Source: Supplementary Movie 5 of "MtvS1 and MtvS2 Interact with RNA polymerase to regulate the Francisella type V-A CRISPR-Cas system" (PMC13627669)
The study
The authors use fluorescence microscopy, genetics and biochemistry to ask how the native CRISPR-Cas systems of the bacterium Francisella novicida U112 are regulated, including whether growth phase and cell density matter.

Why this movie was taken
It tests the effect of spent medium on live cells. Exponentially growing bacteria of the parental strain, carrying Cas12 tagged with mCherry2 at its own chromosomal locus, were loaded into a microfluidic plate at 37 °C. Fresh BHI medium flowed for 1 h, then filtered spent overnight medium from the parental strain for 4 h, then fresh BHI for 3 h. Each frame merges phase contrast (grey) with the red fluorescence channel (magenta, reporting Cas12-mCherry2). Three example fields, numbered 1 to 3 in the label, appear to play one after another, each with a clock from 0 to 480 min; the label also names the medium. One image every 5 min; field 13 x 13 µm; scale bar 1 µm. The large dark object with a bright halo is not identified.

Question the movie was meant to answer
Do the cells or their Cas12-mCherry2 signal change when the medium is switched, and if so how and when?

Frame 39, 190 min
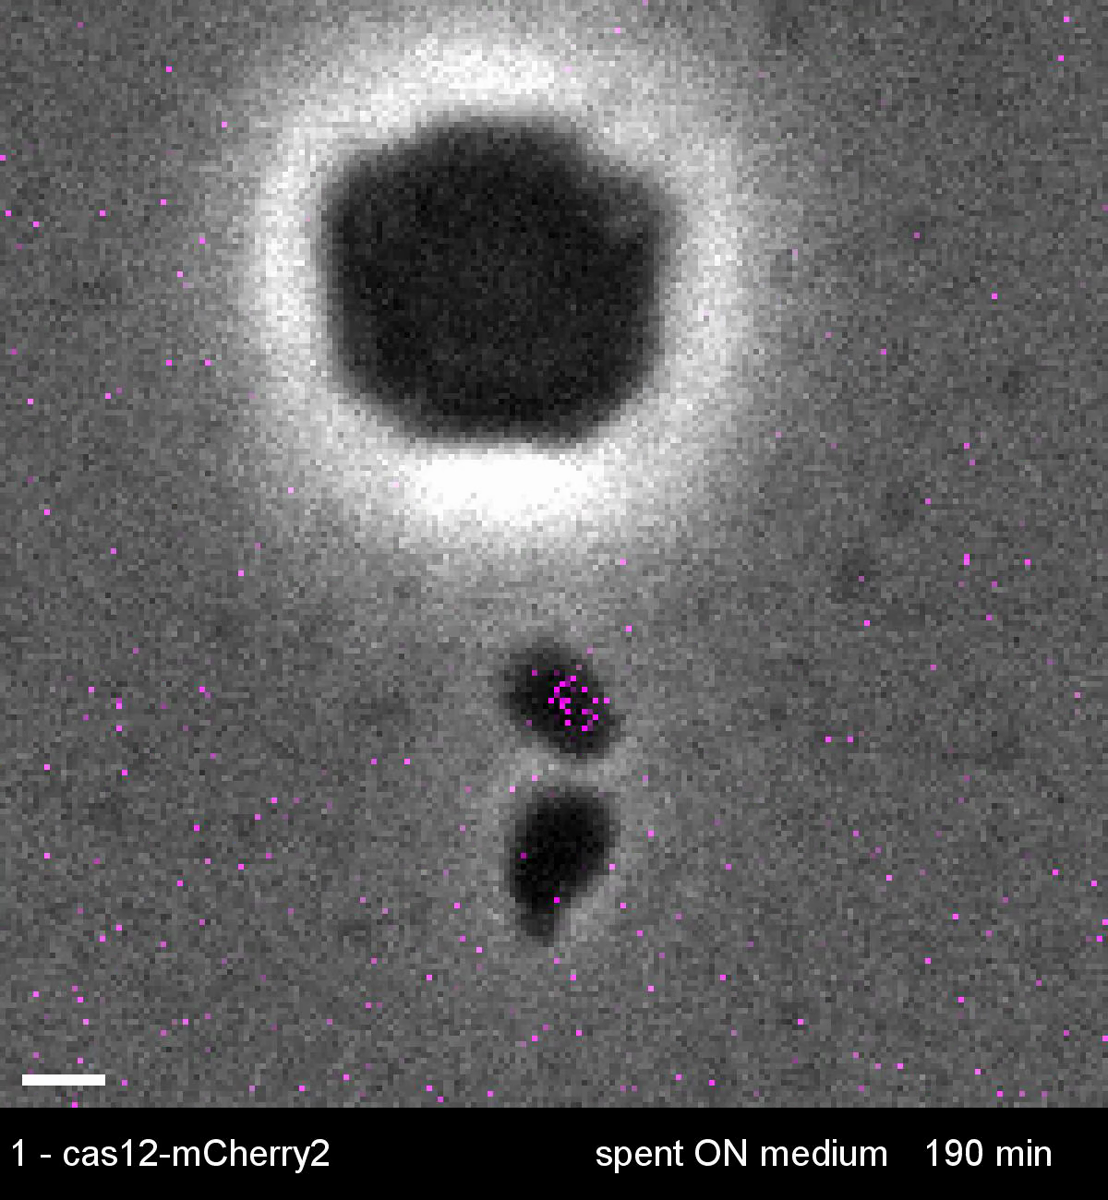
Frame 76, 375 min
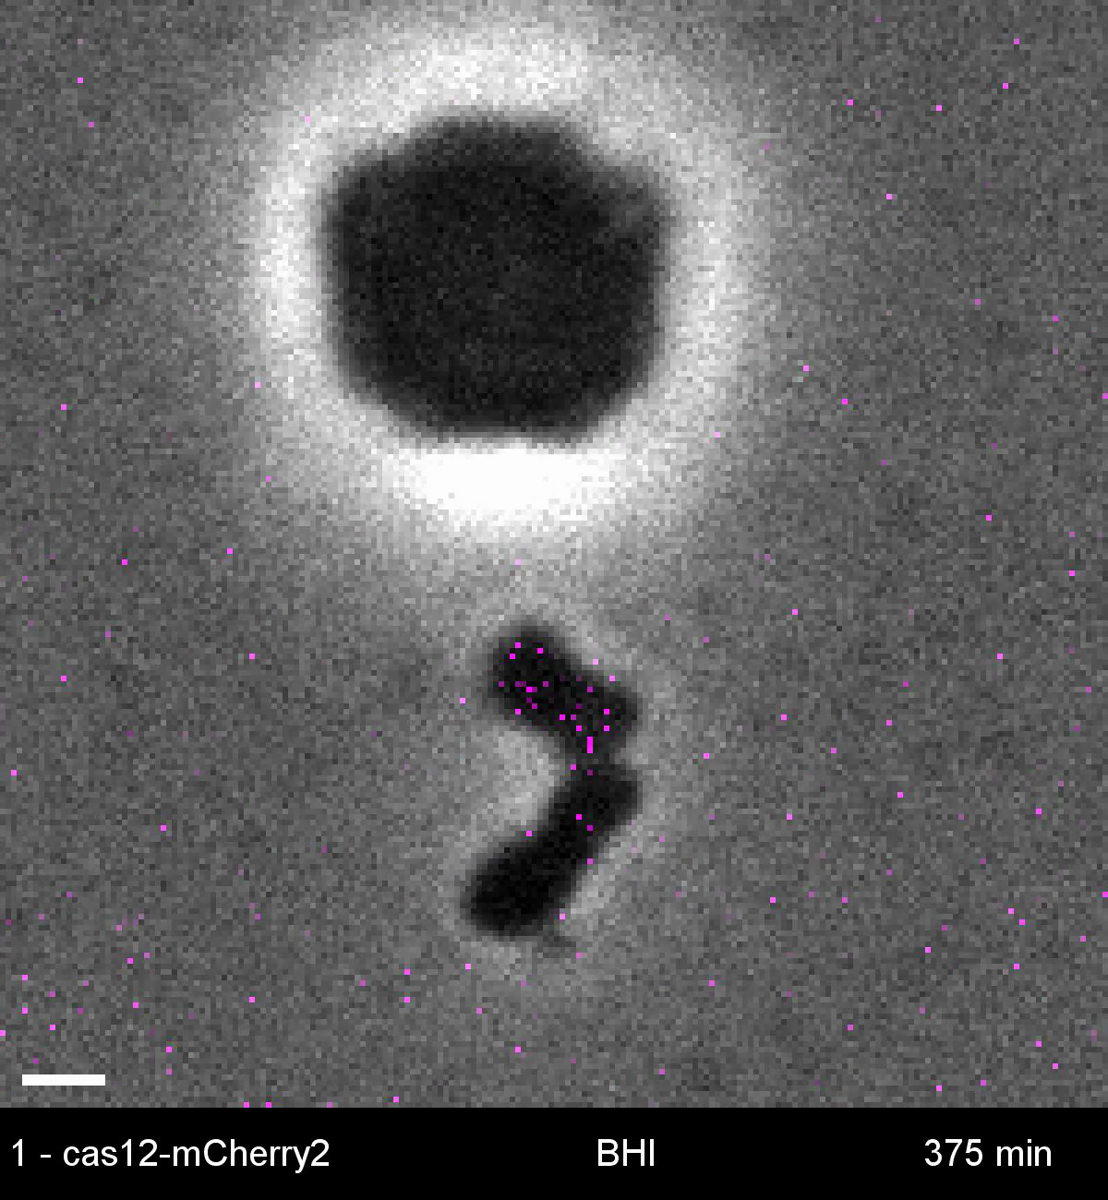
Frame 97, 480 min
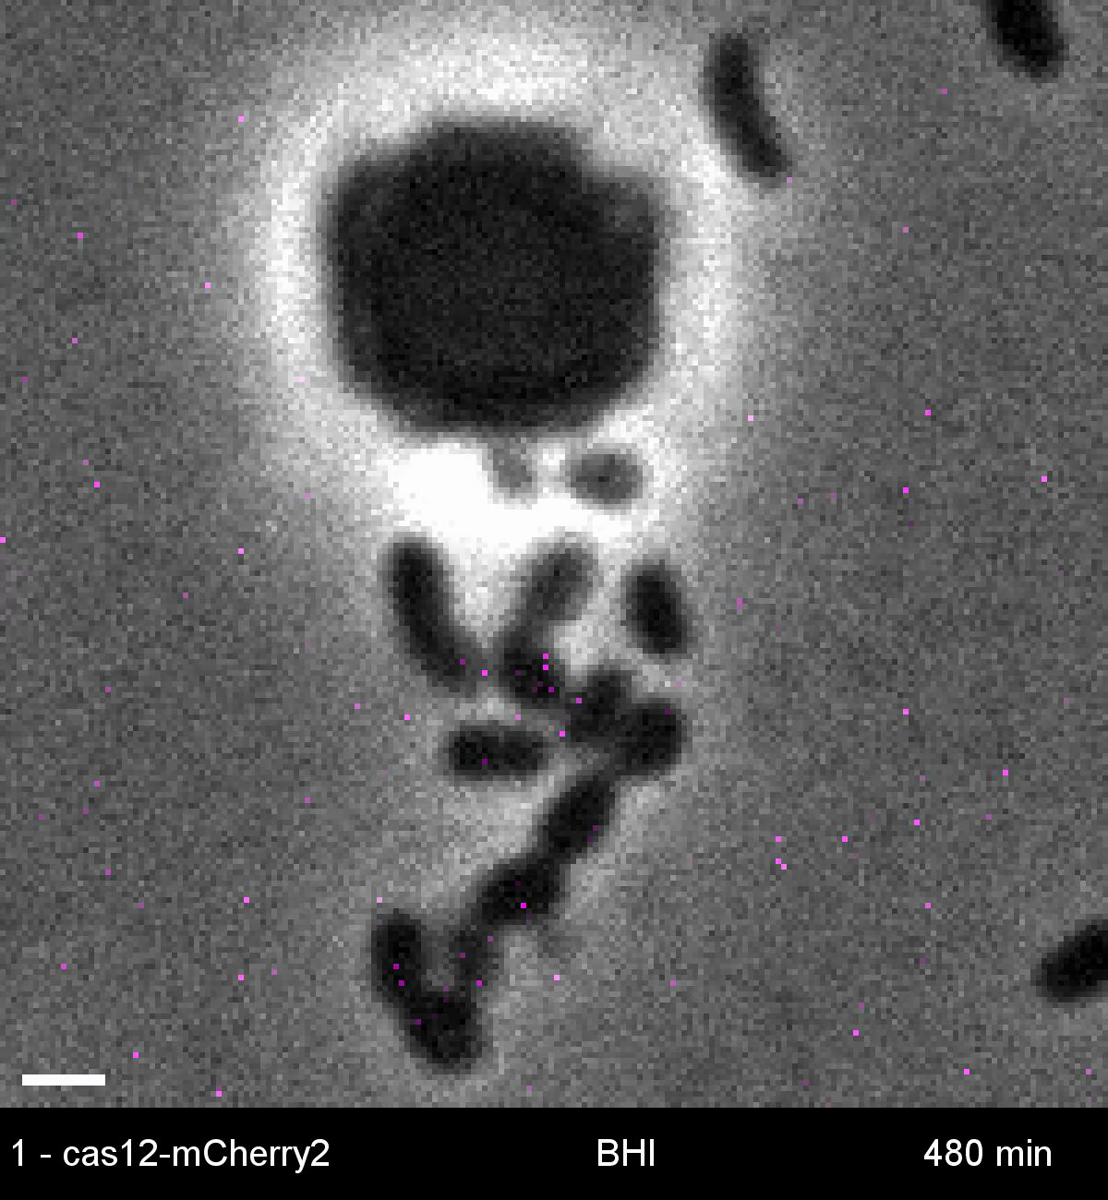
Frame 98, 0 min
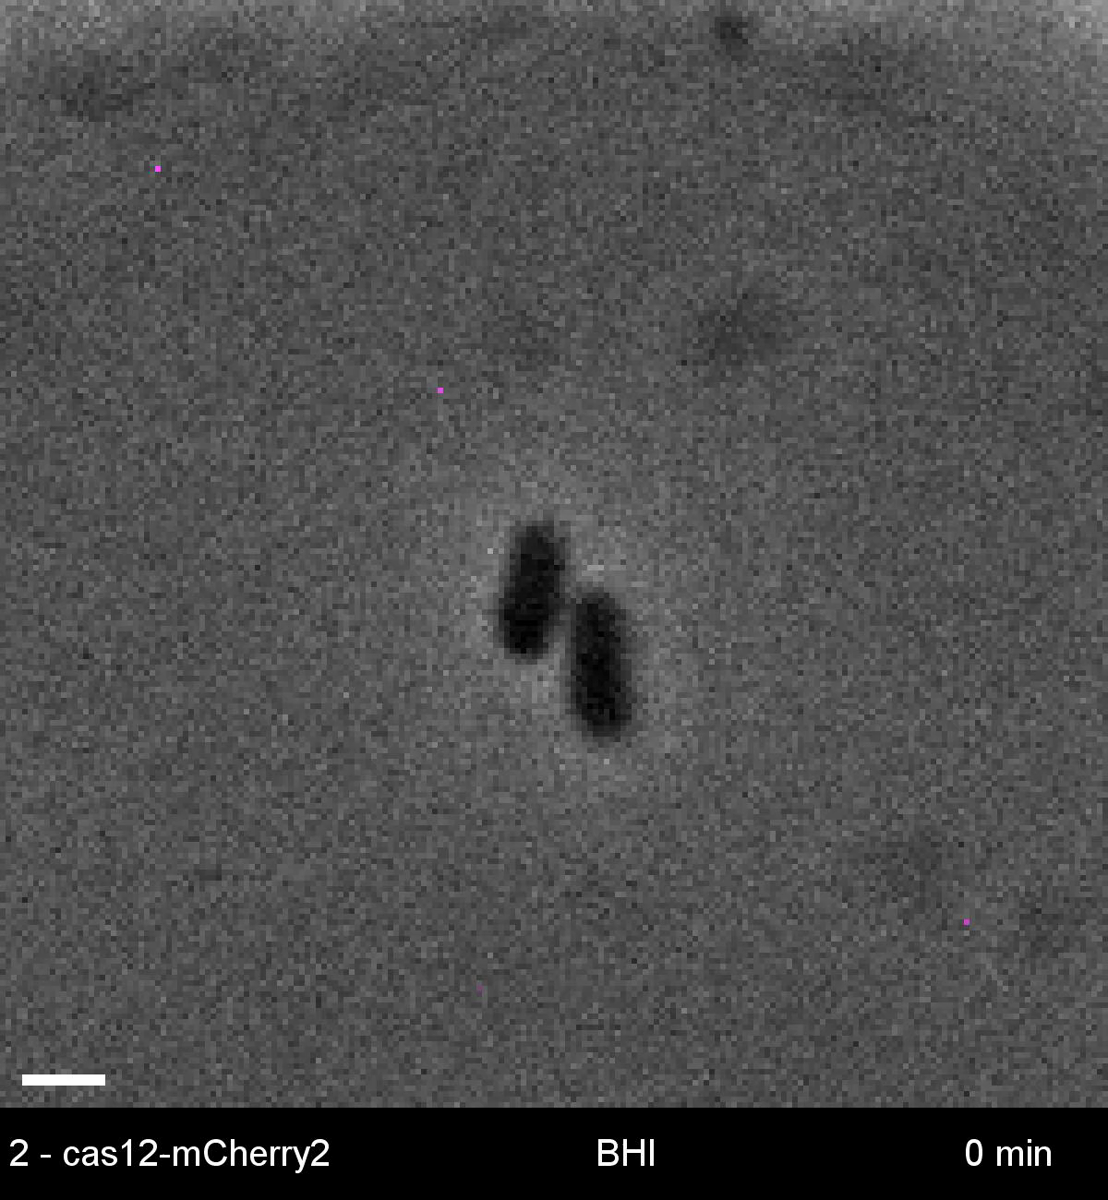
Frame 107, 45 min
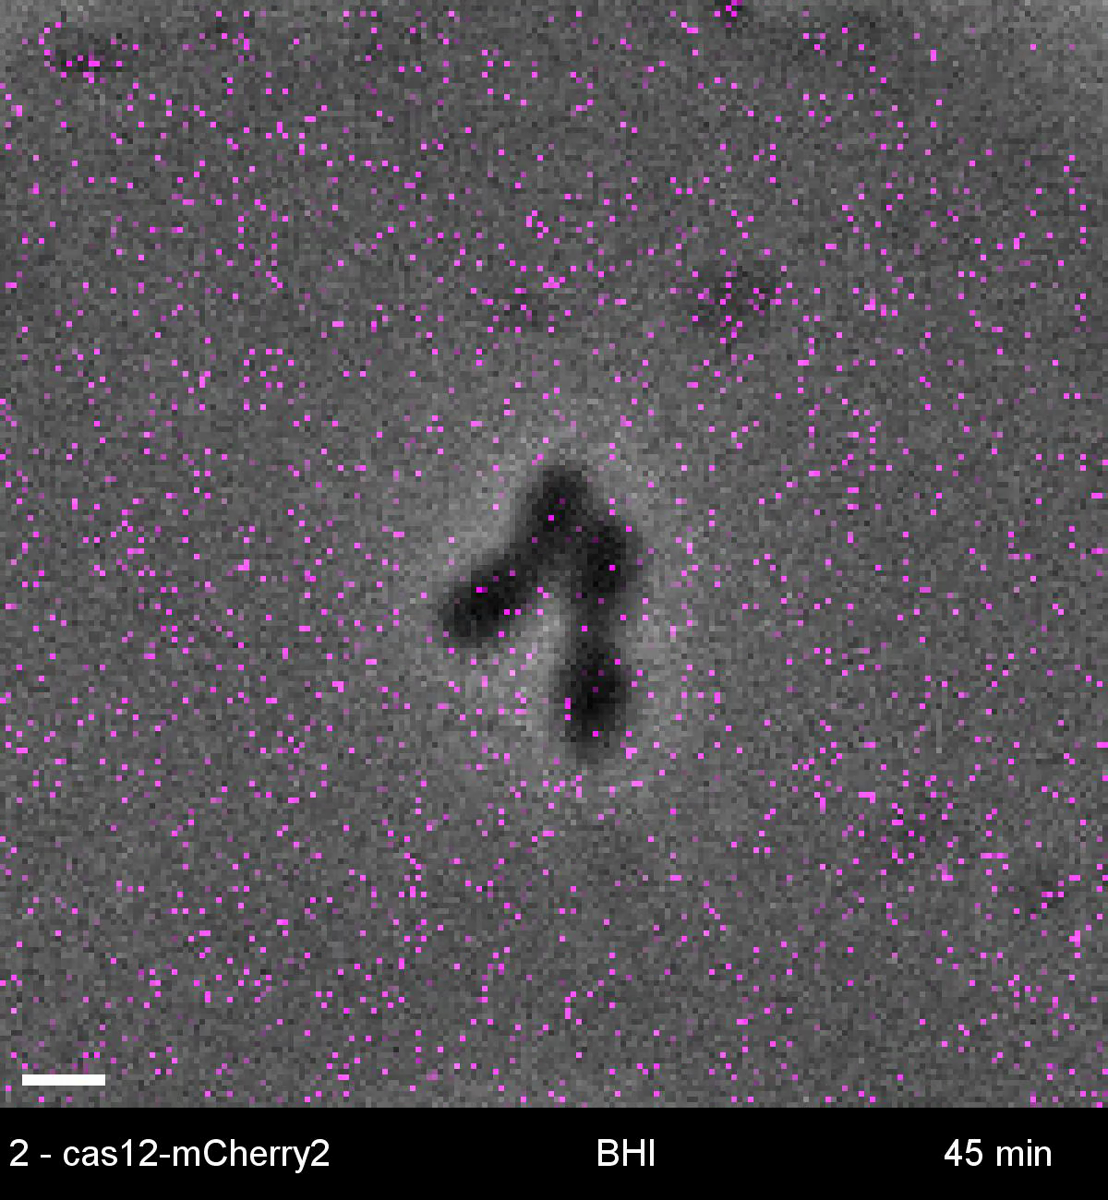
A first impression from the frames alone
Every sister pair has one strong and one weak Cas12 responder. Seen: in each of the four pairs formed just before the switch, one sister has a clearly denser Cas12-mCherry2 cluster than the other (field 1 upper over lower, field 2 left over top and lower over right, field 3 lower over upper). The sisters share medium and recent history. Inference: if cells responded independently, some bright-bright or dim-dim pairs would be expected. A consistent one-strong, one-weak pattern suggests asymmetry set at division, such as pole age, unequal inheritance of a regulator, birth size or cell-cycle phase. Limits: there are only four pairs, field 3 differs only in degree, and the thresholded display and cell thickness exaggerate differences. The brighter sister is also the larger one in some pairs.

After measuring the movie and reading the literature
Some sister bacteria switch on Cas12 unequally
In spent medium, 3 of 4 pairs of sister bacteria ended up with clearly unequal amounts of the CRISPR protein Cas12, but chance pairing of unequal cells would give this easily and a companion movie shows mostly similar sisters, so a fixed "one strong, one weak" rule is not supported.

What cannot be tested comes first. The movie gives a thresholded display of four sister pairs, without raw intensity, a reference colour or pole age, and main Fig. 4 could not be viewed. No cause can be shown.

When growing Francisella novicida meet spent medium they stop, round up and make Cas12. I followed the divisions, so the pairs are true sisters, and counted lit magenta pixels at camera resolution. The named sister leads throughout in 4 of 4 pairs. The contrast is large in 3 of 4: corrected for the display threshold, the pairs read 1.36/0.21, 1.34/0.52, 1.23/0.07 and 1.37/1.15 noise units. Field 3 is nearly equal. Two of eight cells stay at or near background.

The step to asymmetry set at division is not supported. Re-pairing the same eight cells all 105 ways, real sisters differ no more than expected (23% of pairings reach the same sum late, 69% early). Four bright and four dim cells give all-mixed pairs 23% of the time. Four pairs give little power, and the smallest within-pair difference is borderline (5.7%), so a rule is not excluded.

Movie 6, with the cas12 promoter on a plasmid, is the one other testable movie. One of 4 pairs ends strongly unequal (47.8/14.7) and three end similar; at 210-235 min two of 4 were more than 2-fold apart. Two pairs converged, as variable lag predicts, but one drifted slightly apart. In Movie 5 the pairs do not converge by 300 min and one widens, so lag alone is not enough; amplitude must vary too. The brighter sister is larger in 3 of 4 Movie 5 pairs, but field 1 is reversed, and in field 2 the first cell to round is dim. The mtvS1 mutant and heat-treated medium show no signal by eye.

The paper describes the average response; I found no sister or single-cell analysis in the passages read, though Supplementary Fig. 4a prints an unequal pair. The nearest opened paper shows mixed, lagged induction among relatives in P. aeruginosa. Cascade levels in E. coli sisters are strongly correlated, which weighs against treating independence as a default. Old/new daughter ribosome ratios are small (1.04-1.11), though asymmetry explained up to about 40% of variance in some daughters.

I conclude that unequal induction between some sisters is real, and ordinary heterogeneity is the likeliest reading (about 70%). Its cause is untested. Hundreds of pairs in raw intensity, compared with cousins and unrelated cells, would decide.

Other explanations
1) Asymmetry set at division (pole age, unequal inheritance of a regulator), about 15%. For: ordering is stable in 4 of 4 Movie 5 pairs, differences persist, the 5.7% statistic, and deterministic old/new asymmetry explained up to about 40% of variance in gene products for daughters of old E. coli mothers. Against: no excess over random pairing; 3 of 4 Movie 6 pairs end similar; published ribosome daughter ratios are only 1.04-1.11. Untested: pole age needs two tracked divisions, and only one is seen before arrest. 2) Size, thickness or rounding as sole cause, about 5%. For: brighter sister larger in 3 of 4 pairs, clearly in field 3; it also rounds first in fields 1 and 3, and in two Movie 6 pairs the brighter cell rounds first or alone. Against: field 1's bright sister is smaller; field 2 top rounds first yet is dim; field 2 right rounds slightly before its bright sister (170 vs 180 min) yet is dim. 3) Threshold display alone, about 4%: inflates ratios but cannot make a stable order; softer-display Movie 6 has a 3.3-fold pair. 4) Damaged dim sister, about 3%: by eye both sisters in fields 1 and 2 regrow in BHI, while field 3's bright one does not (supplied sheets). 5) Focus or local flow, about 3%: sisters touch and both look sharp; not measured.

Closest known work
Nearest: PMC8262847 (opened): P. aeruginosa T3SS after an activating signal; single cells found ON, OFF or mixed microcolonies, cells differ in lag, and cells with prior ExsA are primed. Same: uneven induction among close relatives under one signal. Differs: organism, system, a known regulator, large counts. PMC10561596 (opened): E. coli Cascade-mCherry in lineages. Same: variation of a Cas protein, with sister analysis. Differs: induced E. coli type I-E; sisters strongly correlated (R = 0.89). PMC11578582 (opened): old and new E. coli daughters differ in ribosome density (ratios 1.04-1.11) and gene products. Same: sister asymmetry. Differs: much smaller, pole age known. PMC13627669 (source, opened): same movie, no sister analysis found. PMC5179492 (opening only): quorum sensing raises CRISPR-Cas expression in Serratia. PMC10359894 (opening only): lineage monitoring of mar induction. Left as new: only that native F. novicida Cas12 is unequal in 3 of 4 sister pairs during a spent-medium shift.

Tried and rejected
Excess sister difference: not found over 105 re-pairings (23% and 69%), though underpowered and with one borderline statistic of 5.7%. Size and rounding as full predictors: fail in at least one pair each. Lag alone: fails for Movie 5, whose pairs do not converge. Link to time since division: the two earliest-divided pairs are the most unequal, but with n = 4 this is not used as evidence. Pole age: not assignable. Background-subtracted ratios: unstable for the two dimmest cells (one goes negative). Regrowth in BHI: judged by eye only.

